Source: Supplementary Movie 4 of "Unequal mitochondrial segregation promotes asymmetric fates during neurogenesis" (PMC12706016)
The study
The authors film neural progenitors dividing in the chick embryonic spinal neuroepithelium, measure how much mitochondrial volume each daughter receives, and follow the daughters to learn their fate.

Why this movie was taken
It is one of several examples combining both measurements for one sister pair. Embryos were electroporated at embryonic day 2 and the tissue imaged live, en face, about 24 h later. Left: 3D reconstruction of the mitochondria (lox-mito-GFP, switched on by Cre inserted at the Tis21 locus) of sisters A (cyan) and B (magenta) just after division; scale bar 5 µm. Rmito is the smaller mitochondrial volume divided by the larger. Right: apical surface outlined by ZO1 fused to a far-red protein (white); coloured dots match A and B. The printed clock runs from 0 min to 33 h 15 min; long-term tracking used 15 min intervals. The authors score a new division as progenitor, and gradual apical shrinkage then detachment as neuron.

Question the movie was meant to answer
How are mitochondria shared between these two sisters, and what does each sister's apical surface do afterwards?

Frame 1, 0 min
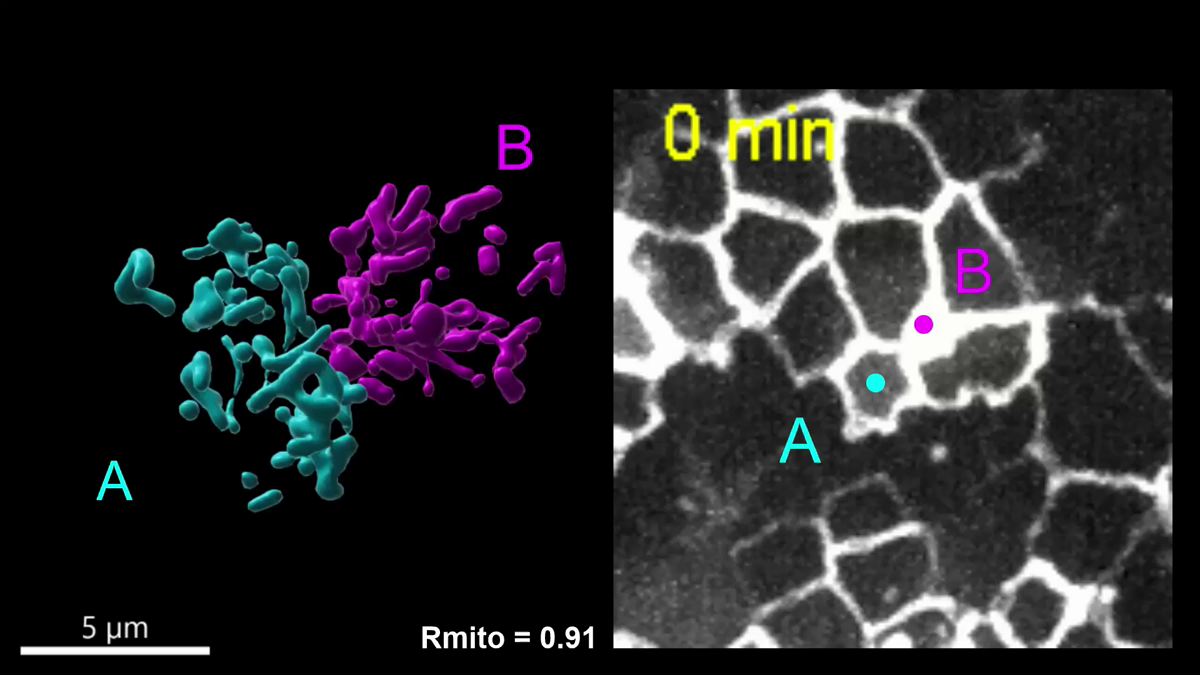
The chick spinal neuroepithelium is a single layer of elongated progenitors joined near their apical ends by a belt of junctions. In this tissue, nuclei rise to the apical surface to divide, and each daughter then either keeps its apical attachment and cycles again or withdraws it and leaves as a neuron. ZO1 marks the junctional belt, so each outline is one cell's apical footprint; the dark gaps are probably unelectroporated cells, since labelling is mosaic. Because Cre sits at the Tis21 locus, mito-GFP reports a mother that had switched on a gene linked to neurogenic divisions, though this alone does not fix either daughter's fate.

The mother has just divided and shared its mitochondria almost evenly: Rmito is 0.91, so the poorer sister holds about 91% of the richer one's volume. Both inherit many short tubules and rounded pieces, as expected if the network fragments for mitosis, and the two sets still lie side by side. Apically the sisters look less alike. A has a small, closed ZO1 ring, whereas B lies in a dense ZO1 patch with no resolved opening, perhaps a very small or still-forming endfoot. That difference does not yet indicate fate; the test is whether each endfoot divides again or shrinks and detaches.

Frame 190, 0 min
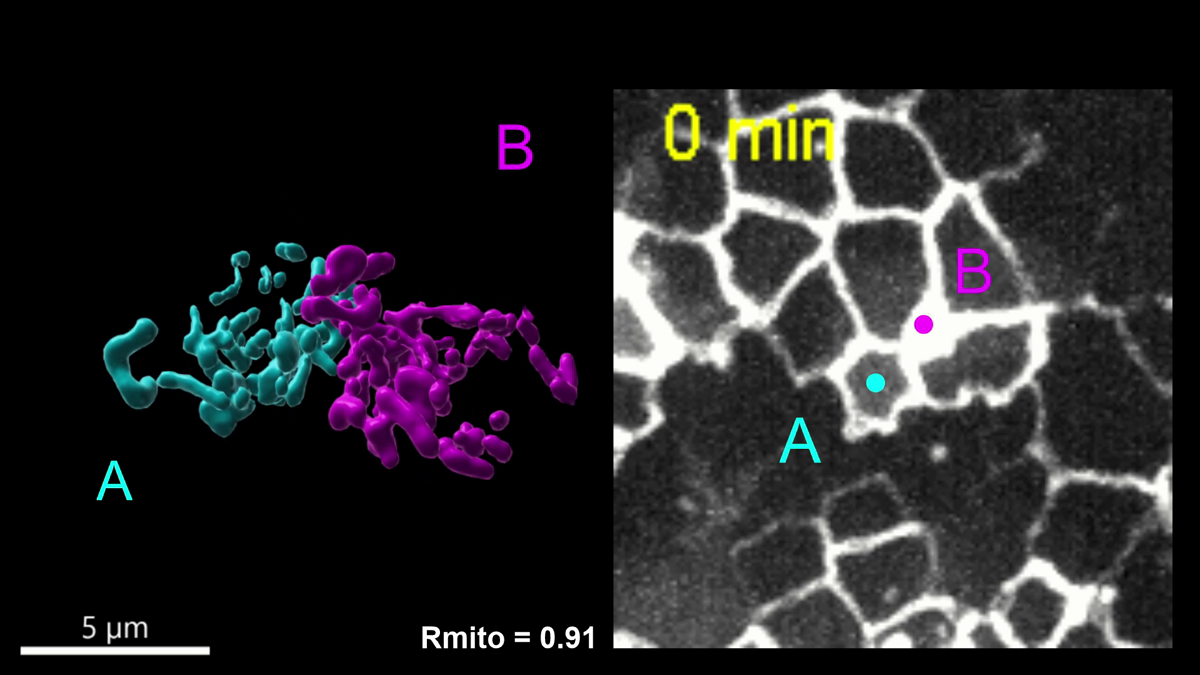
The sisters have not changed: the clock is still at 0 min, and the mitochondria seem to shift only because the reconstruction is being rotated. Both endfeet are also exactly as before.

The turning view does show how the organelles were divided. From every side, the two sets occupy neighbouring territories that meet along one face, so their closeness is real and fits daughters still pressed together just after division. In some views each sister's mitochondria spread around emptier spaces, which could be where the re-forming nuclei exclude them, although no nuclear marker is shown. B looks bulkier than A at this angle, but this reflects overlap in the projection; the measured volumes remain nearly equal.

The rotation also softens the earlier description of fragmentation: alongside short pieces, both sisters contain larger branched clusters. These could be connected tubules, or close neighbours merged by the surface rendering.

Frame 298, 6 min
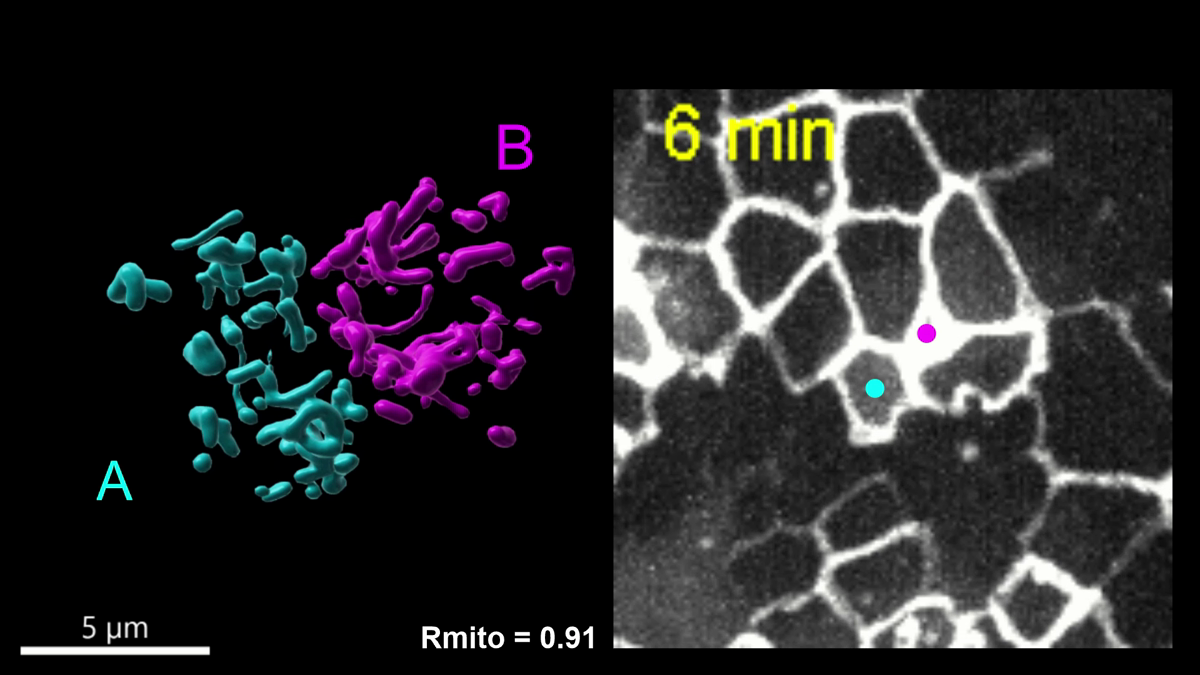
Over the first 6 minutes, both sisters keep their apical attachments and neither commits visibly to a fate. A still has a small, closed ZO1 ring, slightly reshaped, while B remains within the dense ZO1 patch beside it without a resolvable opening. Nearby outlines also bend a little, so A's change probably reflects ordinary tension across the shared junctional belt, or slight tissue movement, rather than the start of withdrawal. B's endfoot may be too narrow to resolve, or its new junctions may still be settling after cytokinesis.

The mitochondria still represent the moment after division, but the turned view separates the sisters' sets more clearly. A narrow gap lies between them, as expected if a new cell boundary divides them, and no mitochondrion visibly bridges it. Much of the apparent branching noted earlier was overlap: many pieces are separate short tubules, though some clusters and a ring-like element in A persist.

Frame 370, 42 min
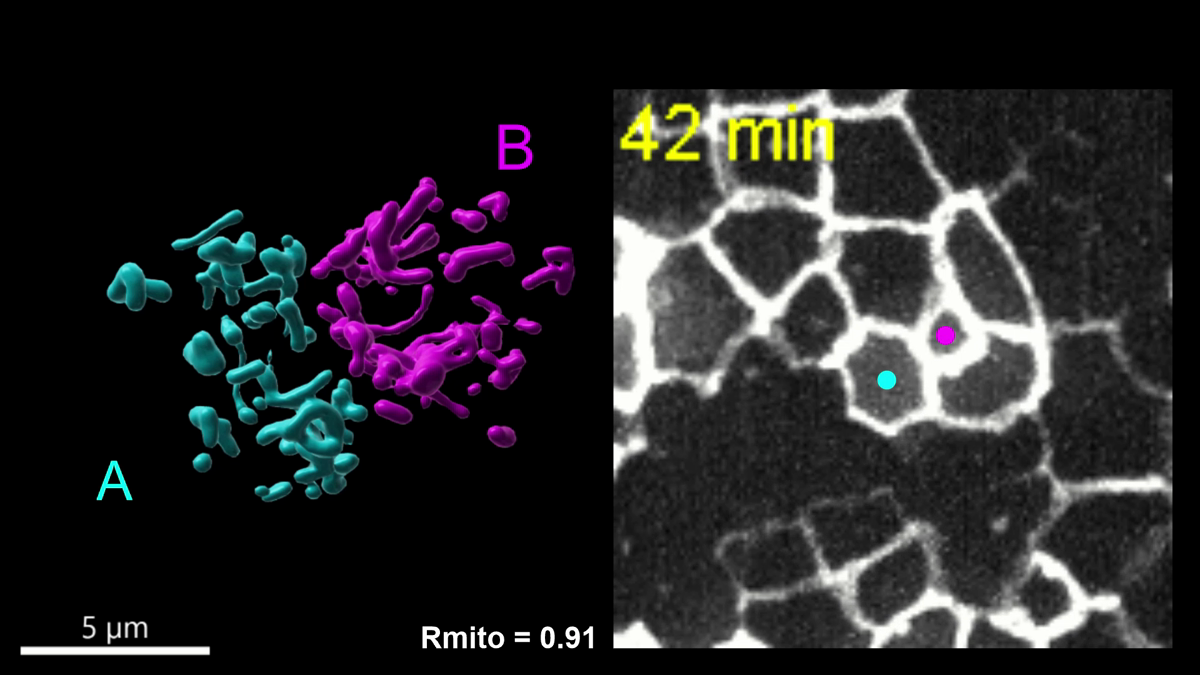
Both sisters are now rebuilding their apical surfaces after division, and both footprints are growing, the opposite of withdrawal. A widens steadily from about 15 min, from a narrow, tapered ring into a broad polygon by 36 min, and ends roughly 40% larger than at 6 min. B's dense ZO1 patch begins to open at about 24 min, and by 42 min it is a small closed ring beside A. B does have its own endfoot, which was at first too constricted to resolve.

A likely explanation is that the junctional belt, gathered and folded by mitosis and cytokinesis, relaxes and spreads as actomyosin tension falls and the cells push back against their neighbours. In other recordings of chick spinal neuroepithelium, dividing cells shrink to their smallest apical area at anaphase and re-dilate over about the next 30 min (PMC10570144), so the timing here is typical. The ragged junction of the cell next to both sisters also straightens, so the local belt seems to be settling too.

B remains much smaller than A despite their nearly equal mitochondrial shares, measured just after division. An unequal start in apical area does not yet predict either fate.

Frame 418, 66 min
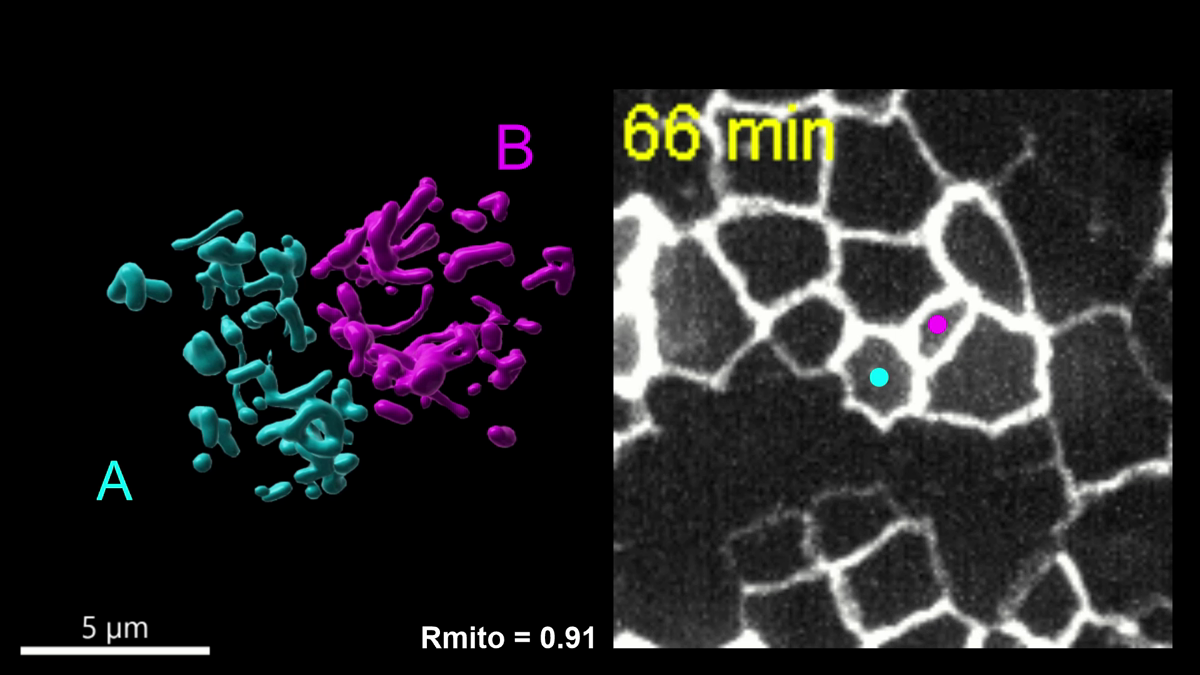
Apical area is being redistributed among the sisters and their neighbours, and the sisters' growth seen earlier has not continued equally. B keeps a small footprint, but its endfoot stretches from a compact ring into a narrow, slanted wedge with a slightly longer opening, so its junctional belt is still unfolding. A stops expanding and becomes modestly smaller by 66 min, although its ring stays closed and polygonal.

The neighbour touching both sisters gains the most, mostly by about 54 min. Its border with B, at first indented by B's thick ZO1 patch, becomes a nearly straight junction. Tension along that border, with the neighbour spreading as the division site relaxes, could both straighten it and squeeze A, but neither force is measured here.

A's small loss is therefore more likely local mechanical adjustment than the start of neuronal withdrawal, which should be sustained and end in detachment. Both sisters remain attached, and nearly equal mitochondrial inheritance still coexists with unequal apical area.

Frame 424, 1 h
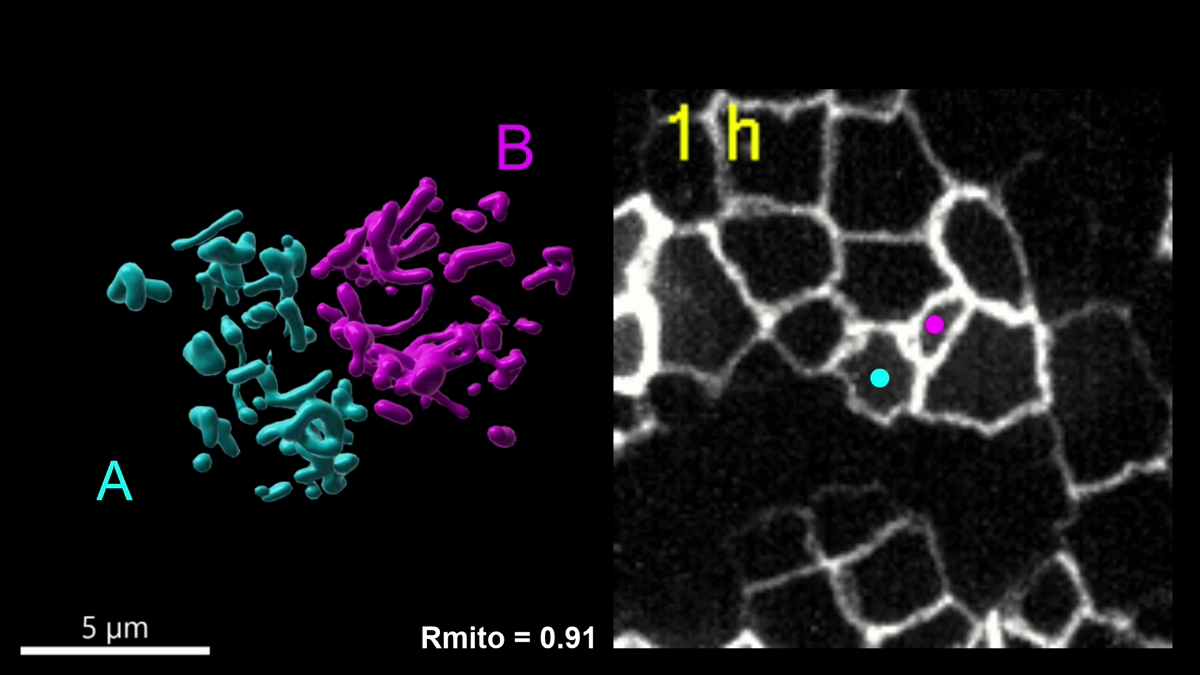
Neither sister has visibly moved toward division or withdrawal. Both keep closed junctional rings beside the same neighbours, B's wedge remains much smaller than A's polygon, and mitochondrial shares remain the just-after-division measurement. The clock passes from 66 min to "1 h", probably because the long-term series with 15 min intervals begins here; the cell outlines match the 66 min image closely, so this is roughly the same moment rather than tissue running backward. ZO1 dims across the whole field together, which fits changed imaging settings better than junction loss.

With less glare, the sisters' junctions can be read more clearly. A's opening looks slightly larger and more jagged only because its borders look thinner: measured between the middles of its junctions, A's area is the same as at 66 min. Its reduction of about a quarter since 42 min is therefore real, but it has paused and is not sustained withdrawal. ZO1 stays concentrated where A and B meet and along part of A's border with the adjacent small cell, suggesting that some junctional belt is still folded or unevenly spread after cytokinesis.

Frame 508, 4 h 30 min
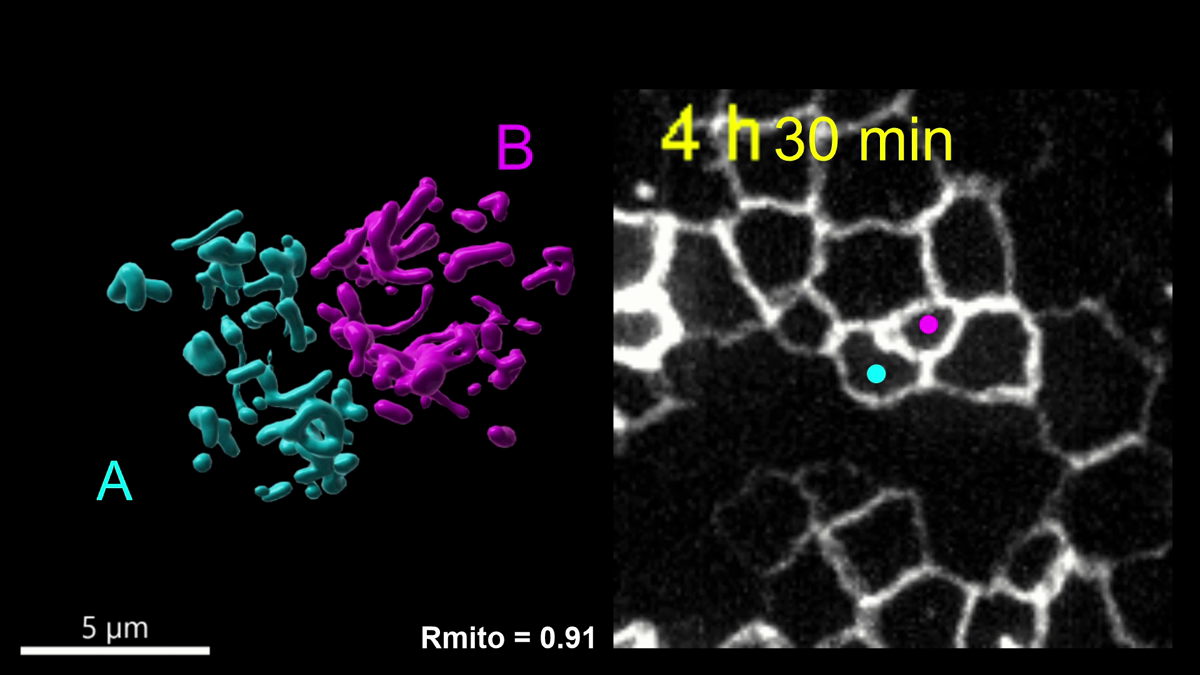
Both sisters stay attached and have not divided, and their apical surfaces slowly converge in size, mostly late in this interval. B first narrows: at about 2 h 45 min to 3 h its opening is a small triangle, somewhat smaller than at 1 h, with thick ZO1 heaped on the side facing A. Only after about 3 h 30 min does it open beyond its earlier size, so its junctional belt spreads in steps rather than steadily. A loses its jagged edge and becomes smoother, wider and flatter, with a modest loss of area.

A's loss is not yet a neuronal signature. The neighbour touching both sisters shrinks more clearly, giving up about a third of its surface, mostly between about 2 h 45 min and 3 h 45 min, and so the gain it made in the first hour. The small cell on A's other side also narrows. Neighbouring endfeet are therefore probably trading area as tension rebalances, and nuclei moving in depth, unseen here, could contribute.

ZO1 remains thick where A and B meet, perhaps newly made junction not yet remodelled to normal width. B, initially the more constricted sister, recovers from its dip and shows no withdrawal so far, so its small starting footprint has not been followed by early loss.

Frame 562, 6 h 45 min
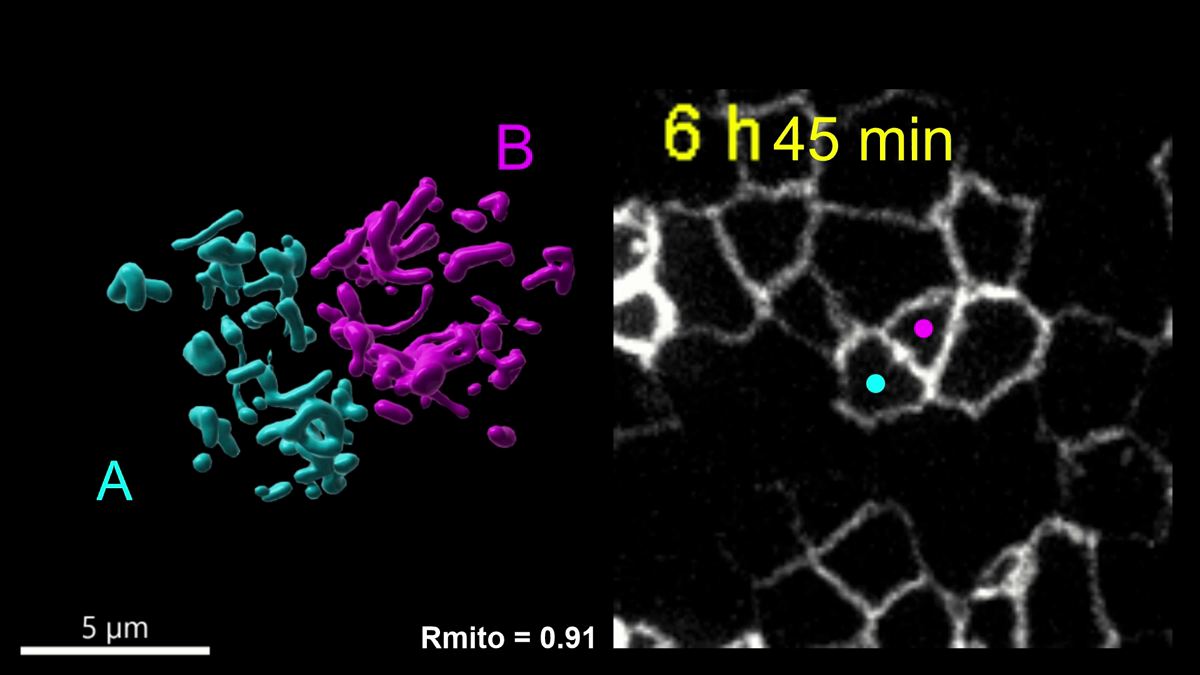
The sisters' new shared junction is maturing: the thick ZO1 that persisted where A and B meet resolves into a longer, nearly straight border of ordinary width. The thinning is already visible by 5 h 30 min, before ZO1 dims across the whole field, so it probably reflects real remodelling, with folded junctional belt drawn out into the growing interface.

Both endfeet gain area. B extends from a compact ring into a clear triangle, while A becomes taller and rounder, weakening any suggestion that its earlier loss was the start of withdrawal. The neighbour touching both also expands, so the sisters' growth does not come at its expense.

Contacts shift too. The short border between A and this neighbour shrinks almost to a point as B's tip extends along it, perhaps the beginning of a neighbour exchange. Neither sister has divided or detached, so fate remains open, still with near-equal mitochondrial inheritance.

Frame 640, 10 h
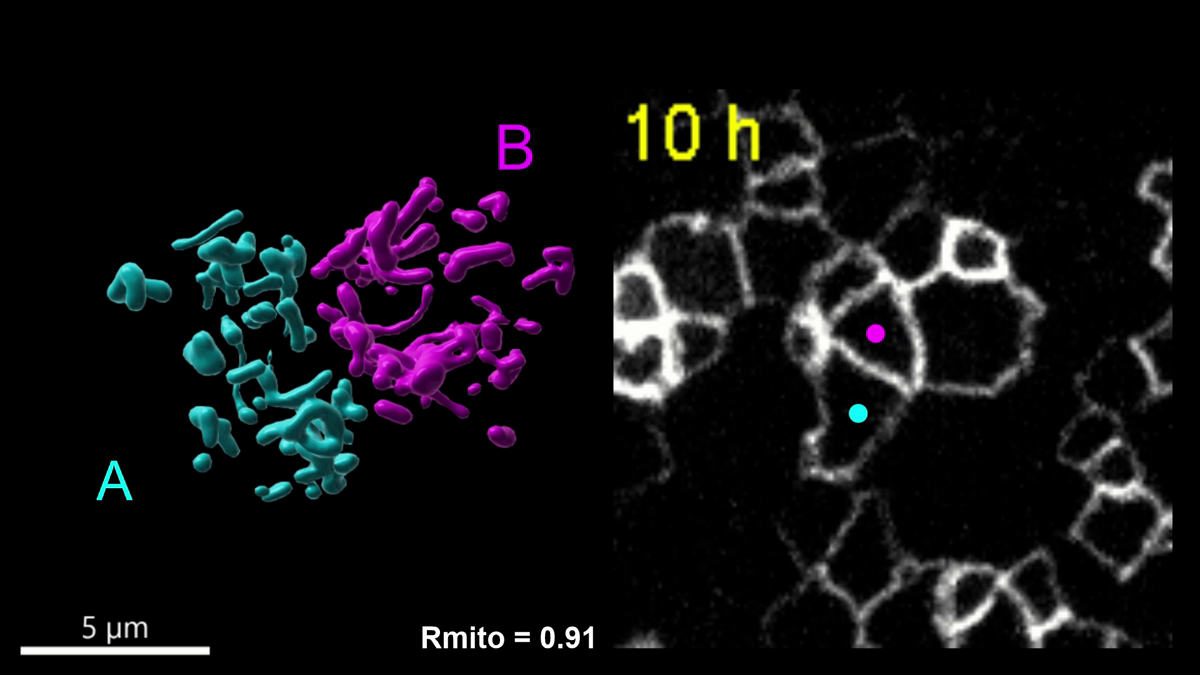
Both sisters end this interval with larger apical footprints, so neither is withdrawing. B first contracts, losing roughly a third of its area by about 7 h 15 min to 8 h, then from about 8 h 30 min spreads until it is well over twice that size. A draws out away from B into a long wedge, longest at about 9 h 30 min to 9 h 45 min, with a blunter end by 10 h. Their shared junction lengthens with them. A's outer borders look fainter, perhaps because they face unlabelled cells and carry ZO1 from one side only.

The neighbourhood is being rearranged more strongly. The broad endfoot bordering B on the side away from A very probably divides: its junctions blur at 9 h 15 min to 9 h 30 min, and at 9 h 45 min its outline is pinched to a point at B, with a small closed ring to one side. B gains surface fastest over just this period, as if taking space the pinched cell gives up. Dividing cells in this epithelium are known to reach their smallest apical area at anaphase (PMC10570144).

The small cell beside A narrows to a tiny bright ring, a candidate for neuronal withdrawal, though it has not yet detached. The ring at the far corner of B's large neighbour also constricts, to about a third of its area at 6 h 45 min. The possible neighbour exchange has not clearly progressed beyond a point contact, and both fates remain open.

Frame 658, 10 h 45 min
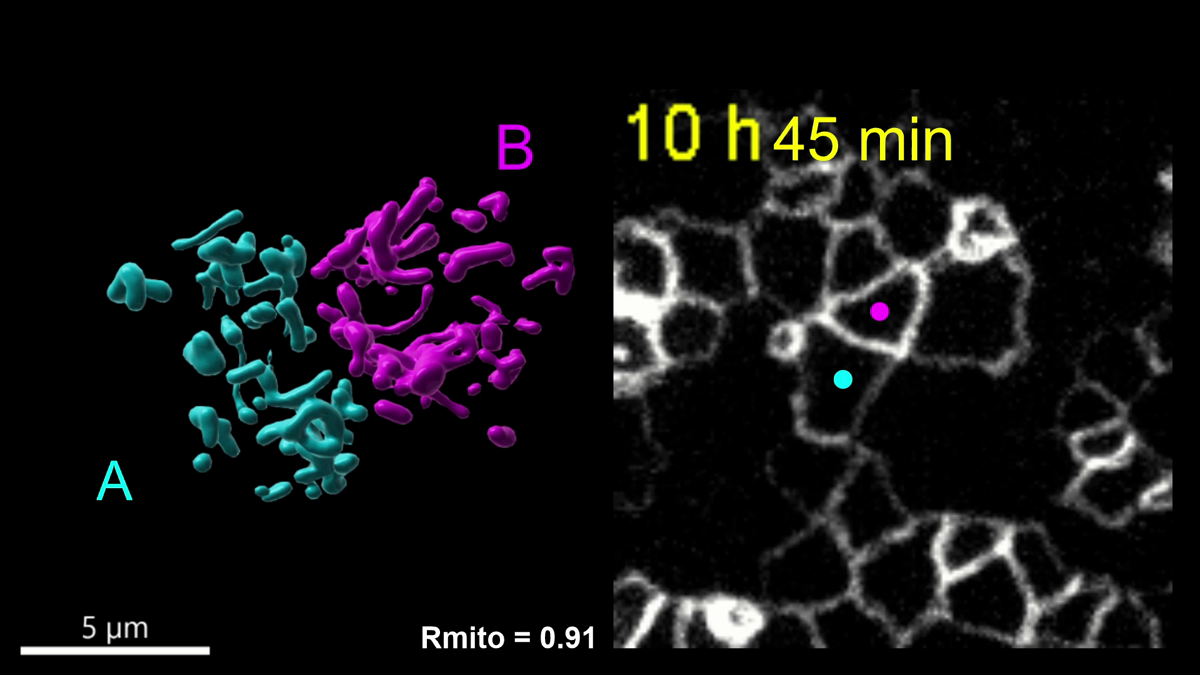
Both sisters remain attached and undivided while the cells around them exchange contacts. A draws in its long wedge and becomes a shorter, blunter endfoot with little change in area, and B's triangle flattens and loses about a fifth of its area. Their shared border stays continuous and thin. These are changes over less than an hour within a tissue that is shifting as a whole, so local remodelling explains them better than neuronal withdrawal. Two young endfeet now sit side by side along B's outer border, where the broad cell was pinched in two, which supports its division.

The small cell beside A shrinks further to a tight, ZO1-rich ring and pulls away from B's corner, ending beside A. It still looks like a neuron candidate, but its endfoot persists. At A's far end, the gap to the next labelled cell closes by 10 h 30 min, perhaps as an unlabelled cell between them gives up surface.

The cell at the far corner of B's large neighbour stays constricted behind a thick ZO1 ring. Its opening looks hazy and a little rounder at 10 h 30 min, but this does not last: by 10 h 45 min it is only about a quarter of its 6 h 45 min area. The long, one-way loss of surface fits a departing neuron better than mitotic rounding, and no two daughters are seen.

